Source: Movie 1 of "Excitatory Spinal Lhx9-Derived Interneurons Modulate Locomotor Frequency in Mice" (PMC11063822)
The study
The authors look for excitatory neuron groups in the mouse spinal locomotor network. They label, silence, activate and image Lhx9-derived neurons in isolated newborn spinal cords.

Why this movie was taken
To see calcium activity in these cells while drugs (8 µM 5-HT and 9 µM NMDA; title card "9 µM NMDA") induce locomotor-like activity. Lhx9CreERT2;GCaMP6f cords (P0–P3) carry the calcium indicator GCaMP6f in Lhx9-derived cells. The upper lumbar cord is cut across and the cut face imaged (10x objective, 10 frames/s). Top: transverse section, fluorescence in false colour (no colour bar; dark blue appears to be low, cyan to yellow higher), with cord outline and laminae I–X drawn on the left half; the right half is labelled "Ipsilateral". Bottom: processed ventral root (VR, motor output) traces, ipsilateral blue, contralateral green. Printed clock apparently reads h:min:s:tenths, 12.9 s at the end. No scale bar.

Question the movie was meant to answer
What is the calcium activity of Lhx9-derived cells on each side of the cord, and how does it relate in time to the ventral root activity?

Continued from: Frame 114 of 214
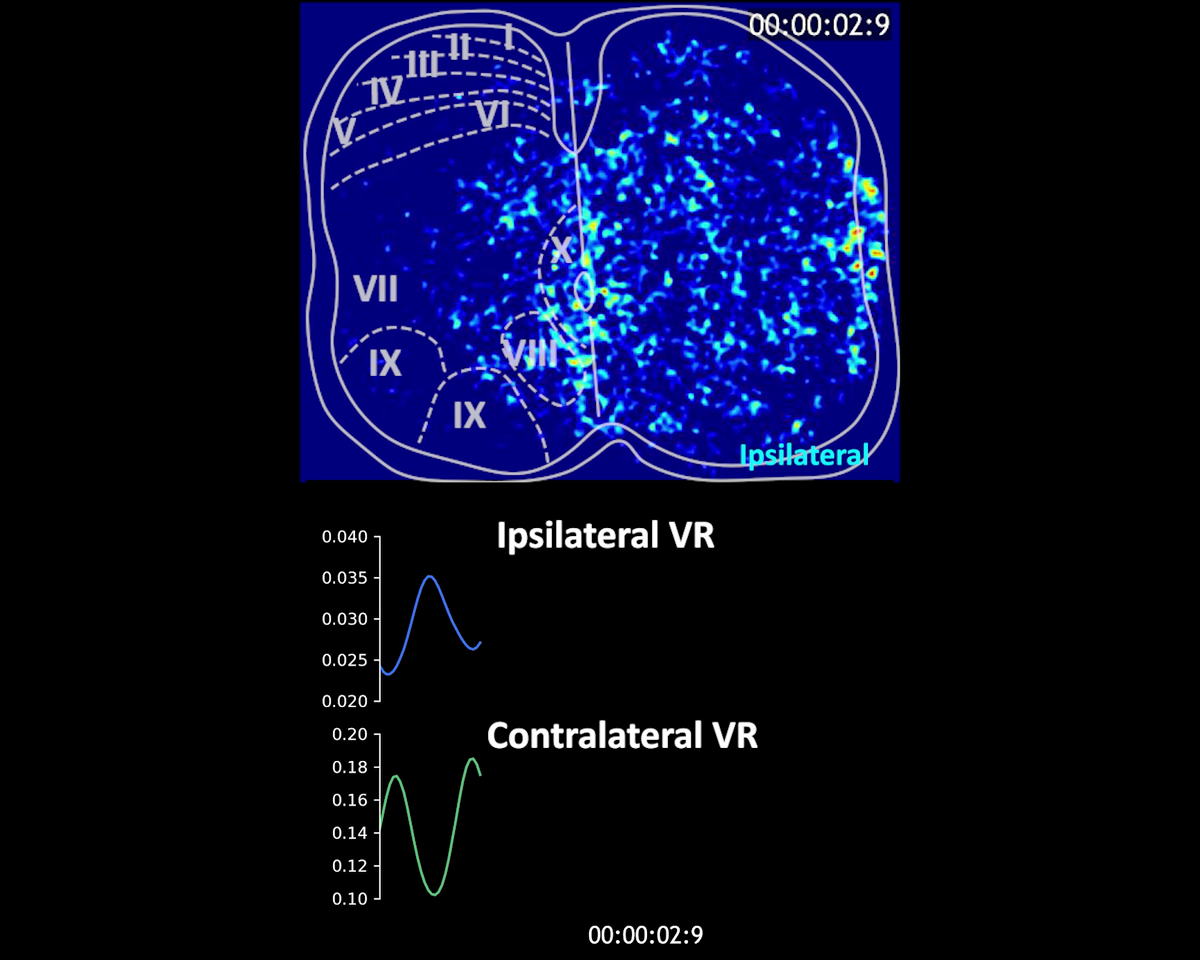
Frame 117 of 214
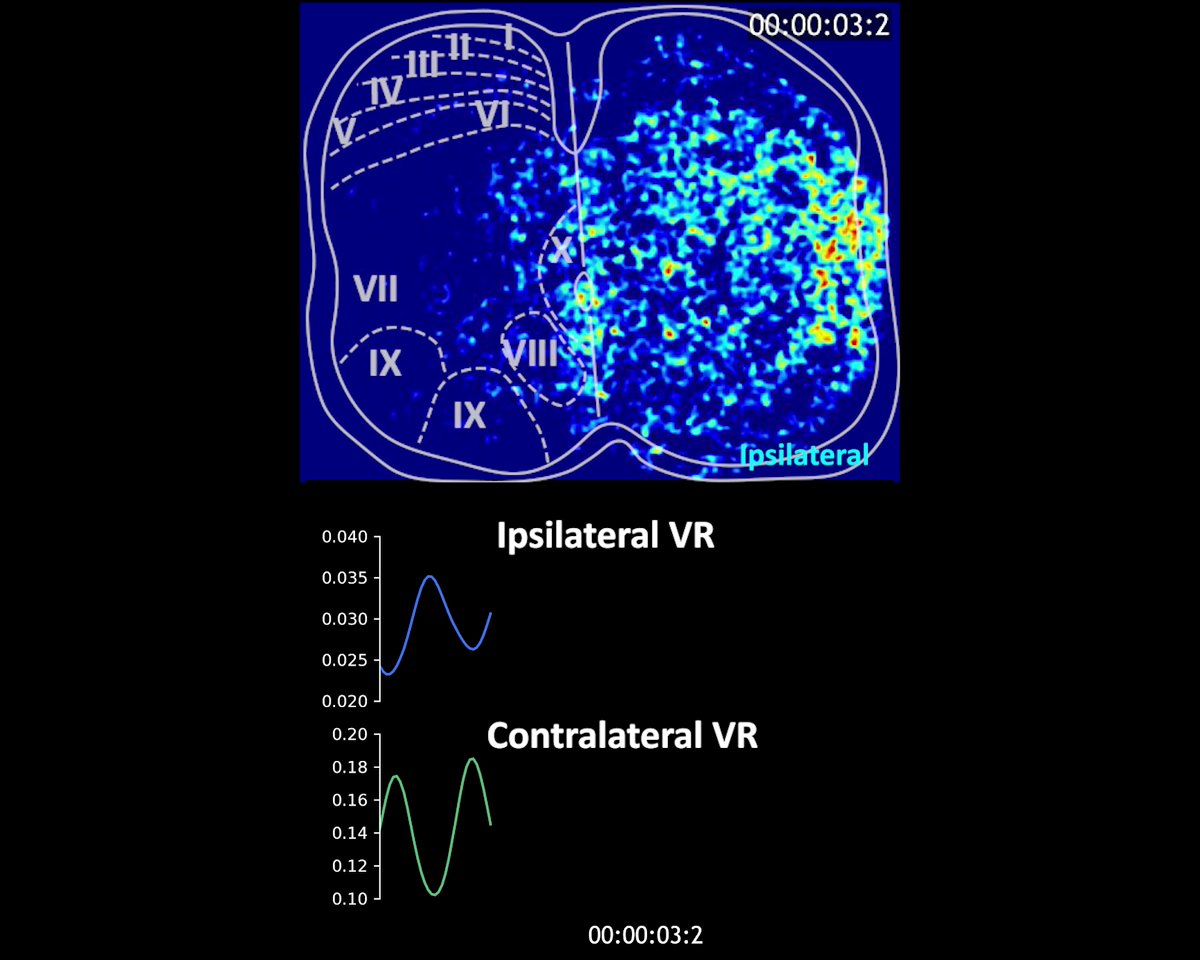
The ipsilateral network recruits its Lhx9-derived neurons into a second burst while the contralateral side shuts down. GCaMP6f signal builds from 2.9 to 3.2 s, becoming denser through the deep dorsal horn and intermediate grey matter and strongest laterally, where the first burst also peaked. The high signal is now continuous from the cord margin into the lateral grey, so edge motion alone is a less likely explanation. This build-up over several tenths of a second probably reflects more cells joining and firing faster, perhaps through mutual excitation, though indicator kinetics also smooth it.

The ipsilateral root rises throughout as the contralateral root falls, so ipsilateral calcium again grows on the rising phase of its own root. Whether it peaks before the root is still open.

Contralateral signal in medial VII and VIII weakens and retreats toward the midline, so the separate medial phase I suggested may be only a delayed shut-off. Activity around the central canal continues.

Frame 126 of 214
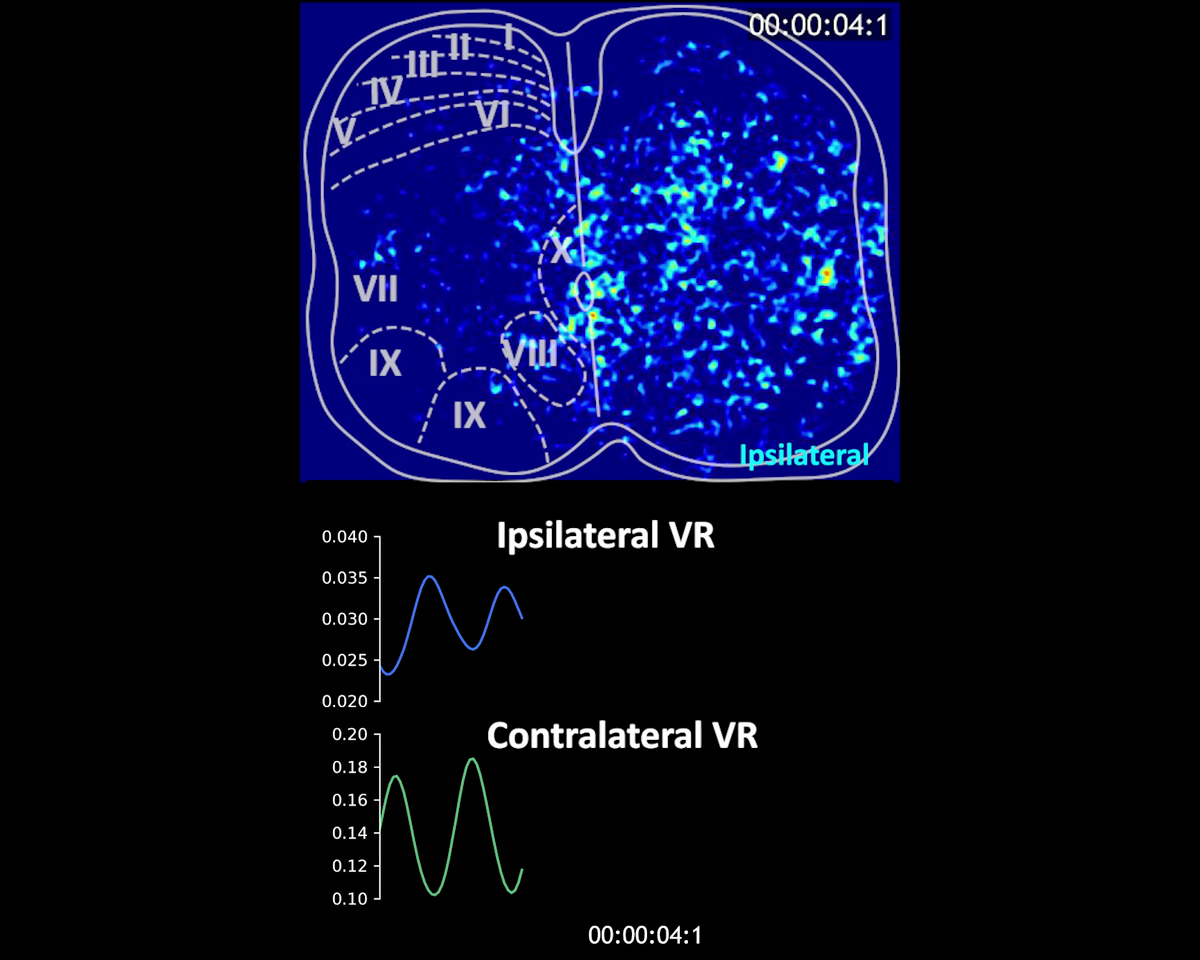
The ipsilateral Lhx9-derived neurons reach the top of their second burst and switch off together with their motor output, so they are in phase with their own root. Their GCaMP6f signal is strongest at 3.4–3.6 s in the upper lateral intermediate grey, the counterpart of upper lateral lamina VII with only a fringe in the deep dorsal horn, and the root peaks near 3.6 s, about 2.2 s after its previous peak. Any calcium lead is therefore only 0–0.2 s here, shorter than in the first burst, which weakens my case for a consistent early lead.

The burst then fades over about half a second. The lateral hot spot thins by 3.8 s and is mostly gone by 4.1 s, while the root is only about halfway down. Indicator decay would slow this fall, so firing probably dropped earlier, through inhibition or adaptation.

The contralateral root bottoms near 3.8 s and turns up as sparse calcium returns to lateral VII and medial regions, so the next handover is probably beginning. Midline activity persists throughout.

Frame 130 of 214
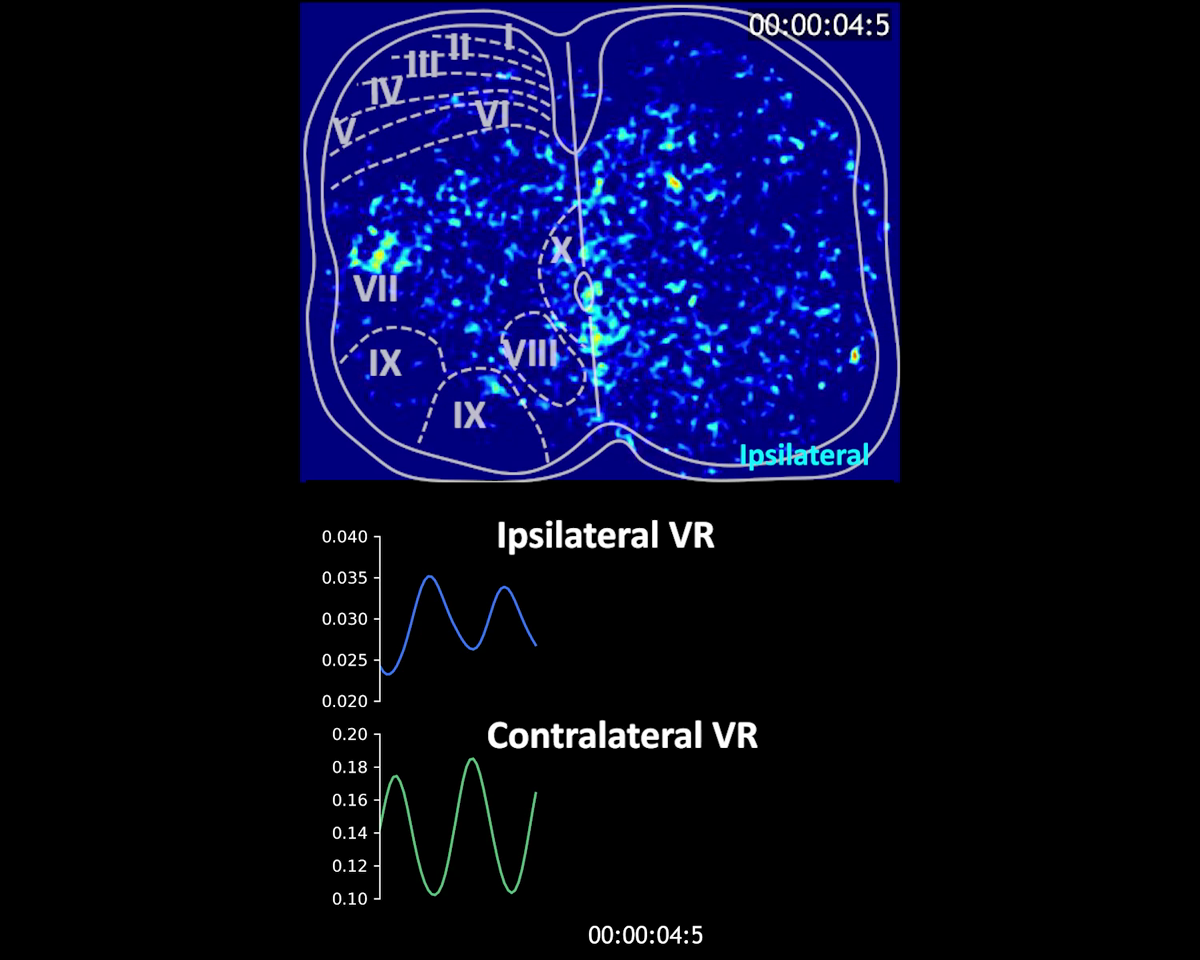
The network hands activity to the contralateral side for a third time, and its Lhx9-derived neurons are recruited as their own root climbs steeply, from about 0.12 to 0.165. GCaMP6f signal spreads through upper lamina VII between 4.1 and 4.5 s. In lateral VII, a faint patch already present at 4.1 s becomes a strong cluster at 4.5 s. Its return to territory used in earlier cycles suggests that the same local group is re-engaged each time, though single cells cannot be followed here.

Ipsilateral calcium fades as its root falls, first and most completely in the lateral grey matter, while medial cells stay active: lateral signal drops by more than half between 4.1 and 4.5 s, medial signal hardly at all. Indicator decay may explain part of the remaining tail, but it should not differ so much between regions, so the shut-off is probably not uniform. The two sides therefore overlap during handover, perhaps because inhibition reaches lateral cells more strongly; out-of-focus light near the midline could also flatten the medial signal. Signal along the midline persists.

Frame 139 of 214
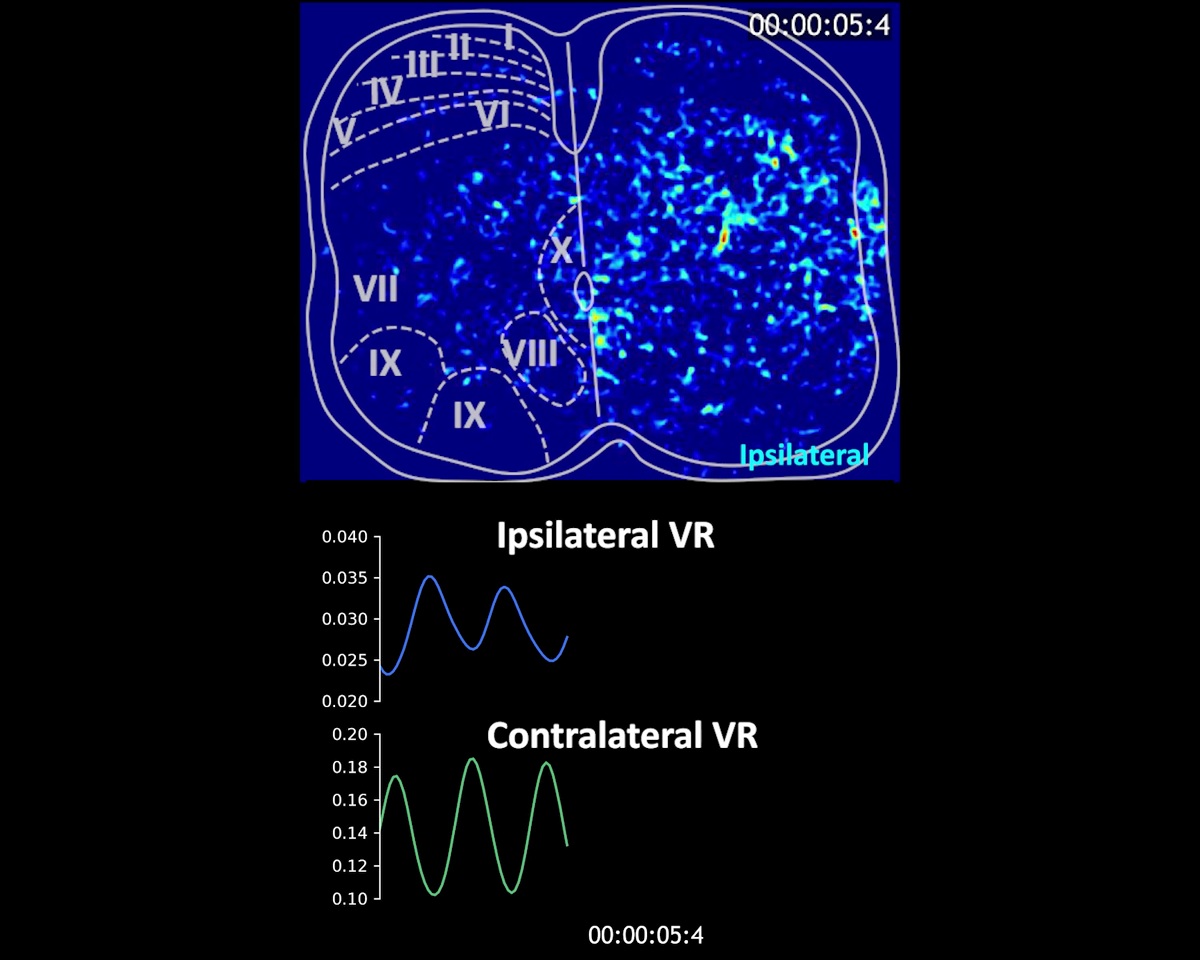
The network completes its third contralateral burst and switches to the ipsilateral side again. Contralateral Lhx9-derived neurons are strongest in lateral and upper lamina VII at 4.8 s, as their root peaks, about 2.1 s after its previous peak. Signal lingers to 5.1–5.2 s and is nearly gone from lateral VII by 5.4 s, with the root halfway down. This weakens the repeated contralateral lead I proposed: here calcium and root are nearly synchronous, and the lingering tail could be indicator decay.

Ipsilateral lateral grey is quietest from 4.6 to 5.1 s, yet a patch in the medial-to-central upper intermediate grey remains active throughout. As the root leaves its trough near 5.0 s, GCaMP6f signal broadens abruptly at 5.2 s and is strong laterally by 5.4 s. Lateral cells thus seem more deeply silenced and recruited later, probably through release from crossed inhibition plus local excitation. Midline signal dips but does not vanish.

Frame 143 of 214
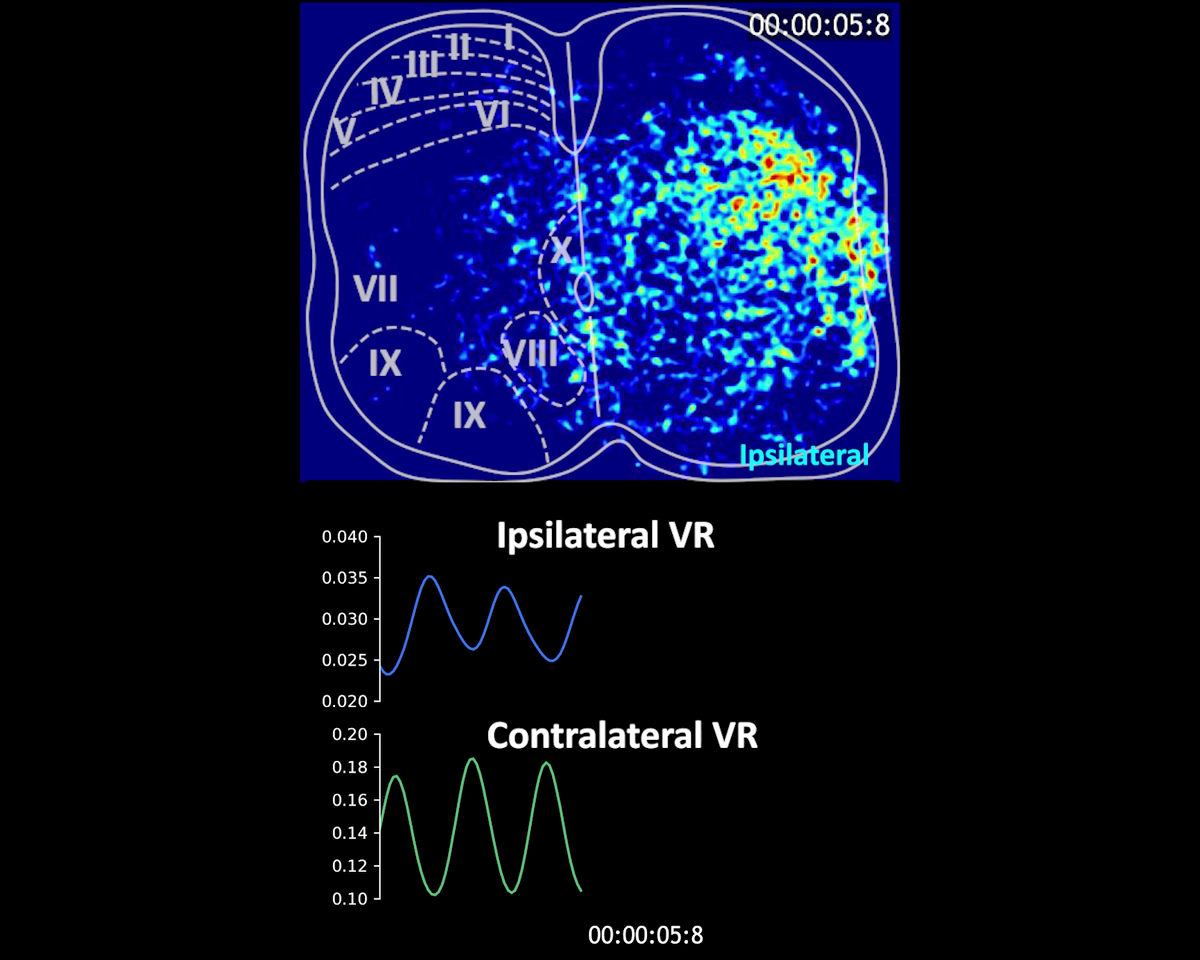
The ipsilateral network drives its Lhx9-derived neurons into a third burst, still building in these frames. GCaMP6f signal gathers along an arc through the upper central and lateral intermediate grey by 5.6 s, while the medial intermediate grey thins. It then surges at 5.7–5.8 s and spreads medially and ventrally. Central and lateral cells climb together, each passing half of its eventual level within about a tenth of a second, so the lateral cells' deeper silence does not make them join much later. Medial cells trail slightly. Local excitation among neighbours could explain such a joint surge, but a shared input to this region could too.

The ipsilateral root climbs from about 0.028 to 0.033, so calcium again grows on the rising phase; its peak is still to come. The contralateral root nears its trough and lateral lamina VII there falls nearly silent, as crossed inhibition would predict. Contralateral medial VII and VIII, however, regain faint signal at 5.7–5.8 s alongside the ipsilateral burst, perhaps from commissural processes or cells, or light scattered from the active side.

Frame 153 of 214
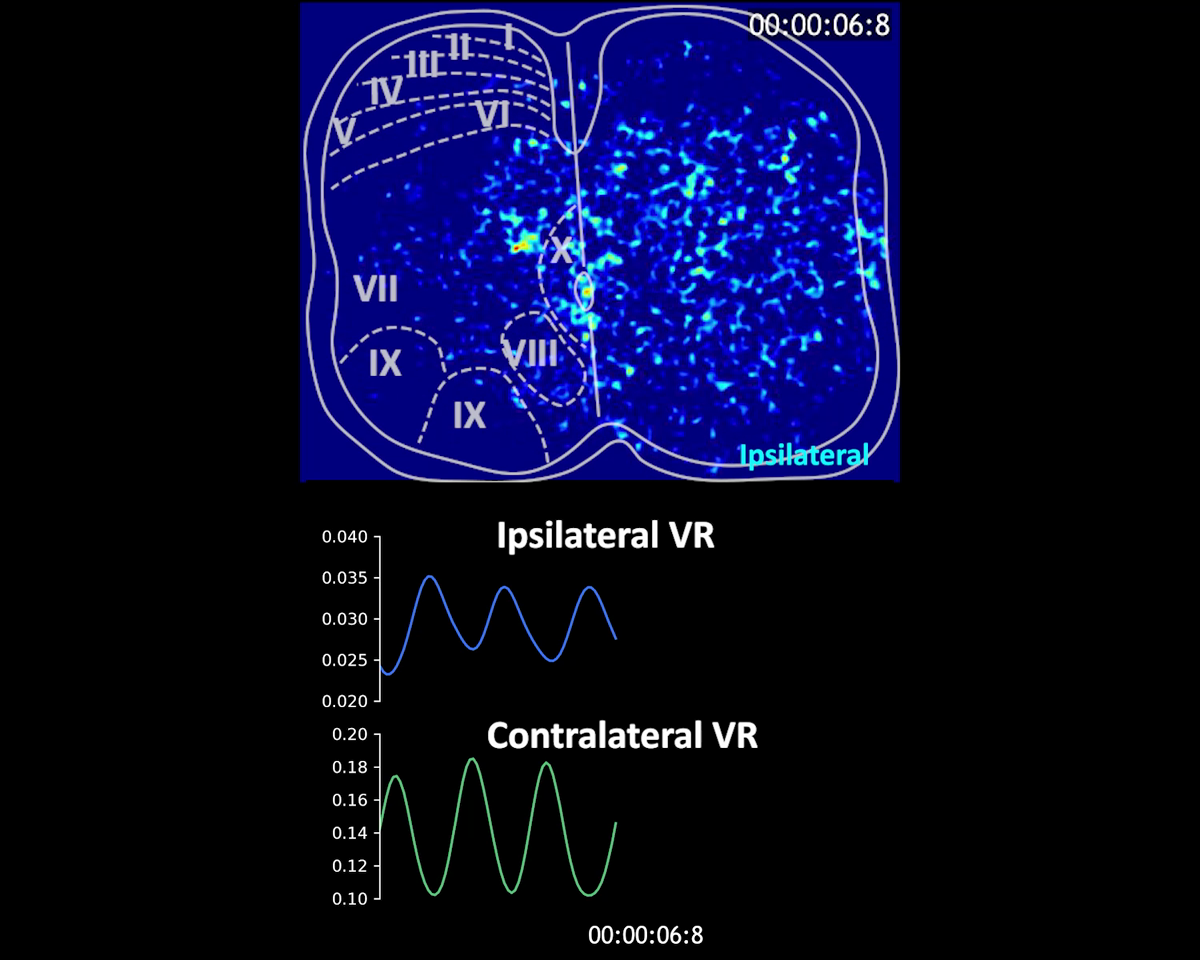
The ipsilateral Lhx9-derived neurons reach the peak of their third burst almost exactly with their motor output, and then shut down. GCaMP6f signal is highest at 6.0–6.2 s in the upper lateral intermediate grey, and the ipsilateral root peaks near 6.0 s, about 2.4 s after its last peak. A fixed calcium lead therefore looks unlikely; in-phase activity fits better. Lateral calcium is stronger than in the second burst but weaker than in the first, while the root's peak equals the second's, so the size of the calcium burst does not set the size of motor output in a simple way.

The lateral focus stays strong to 6.3 s and mostly disappears by 6.8 s. This graded fall probably combines declining firing with indicator decay.

Contralaterally, a compact focus in medial VII beside lamina X appears at about 6.4 s and brightens by 6.6 s, and upper medial VII broadens by 6.8 s. Lateral VII remains sparse although its root is halfway up, so medial cells, perhaps released from inhibition sooner, begin this handover. Their rise as ipsilateral signal fades argues against scattered light.

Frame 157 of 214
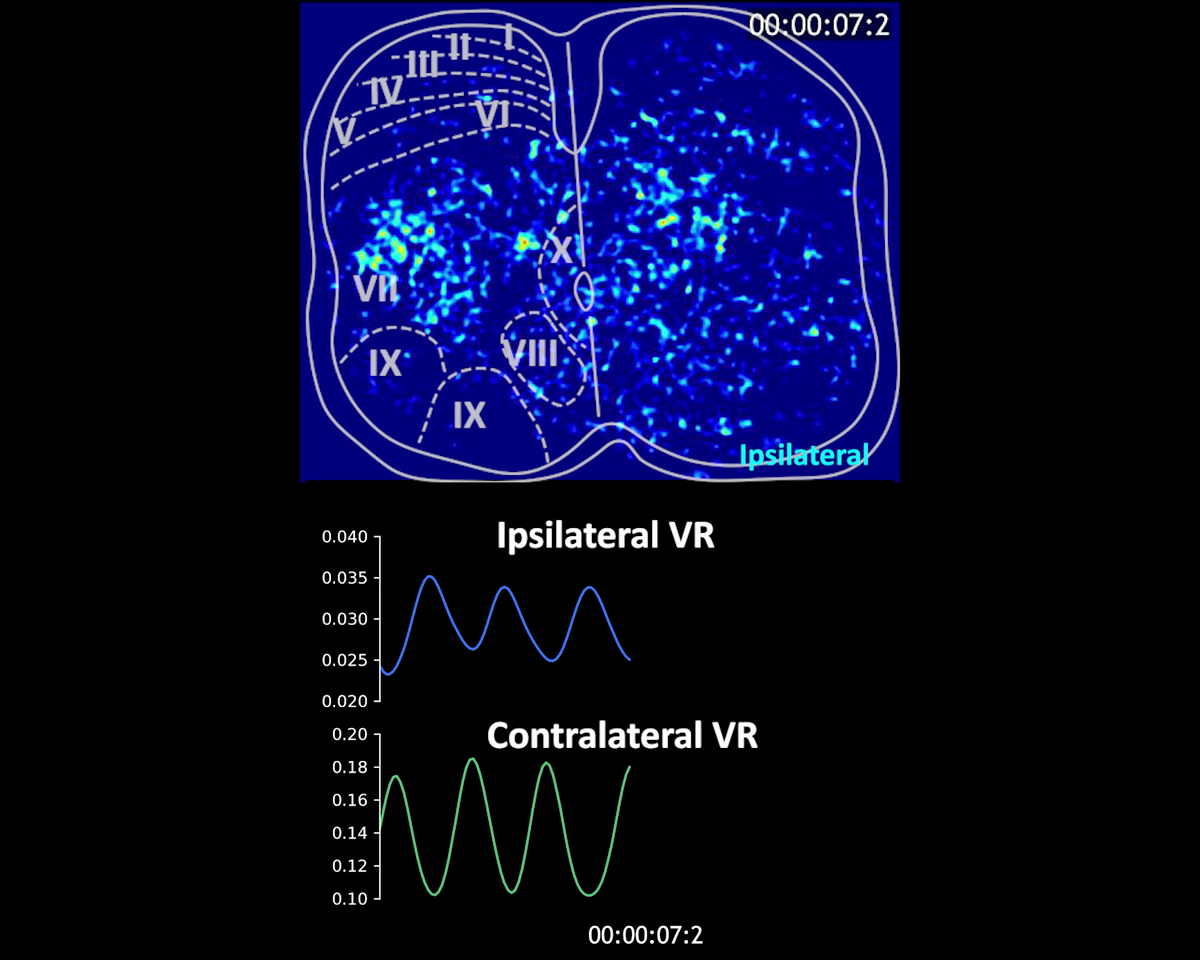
The network recruits the contralateral lateral Lhx9-derived neurons last, completing a medial-to-lateral handover. Medial VII beside lamina X stays active from 6.8 to 7.2 s, while lateral VII carries only scattered signal until 7.0 s, shows strong foci at 7.1 s and forms a dense cluster by 7.2 s. This fits earlier release or stronger excitation of medial cells, although a medial drive onto lateral cells is only a guess. The contralateral root has already climbed from about 0.15 to 0.17 before that cluster brightens, so these lateral cells are unlikely to start this motor burst; they may reinforce it. Indicator delay and smoothing of the root trace limit that conclusion.

Ipsilateral lateral signal thins as its root falls toward 0.025, but a medial-to-central upper intermediate patch is prominent at 7.0 s and persists at 7.2 s. A similar patch stayed active in the previous ipsilateral quiet phase, so some cells there probably follow a different phase or fire more tonically. Signal around the central canal weakens by 7.2 s.

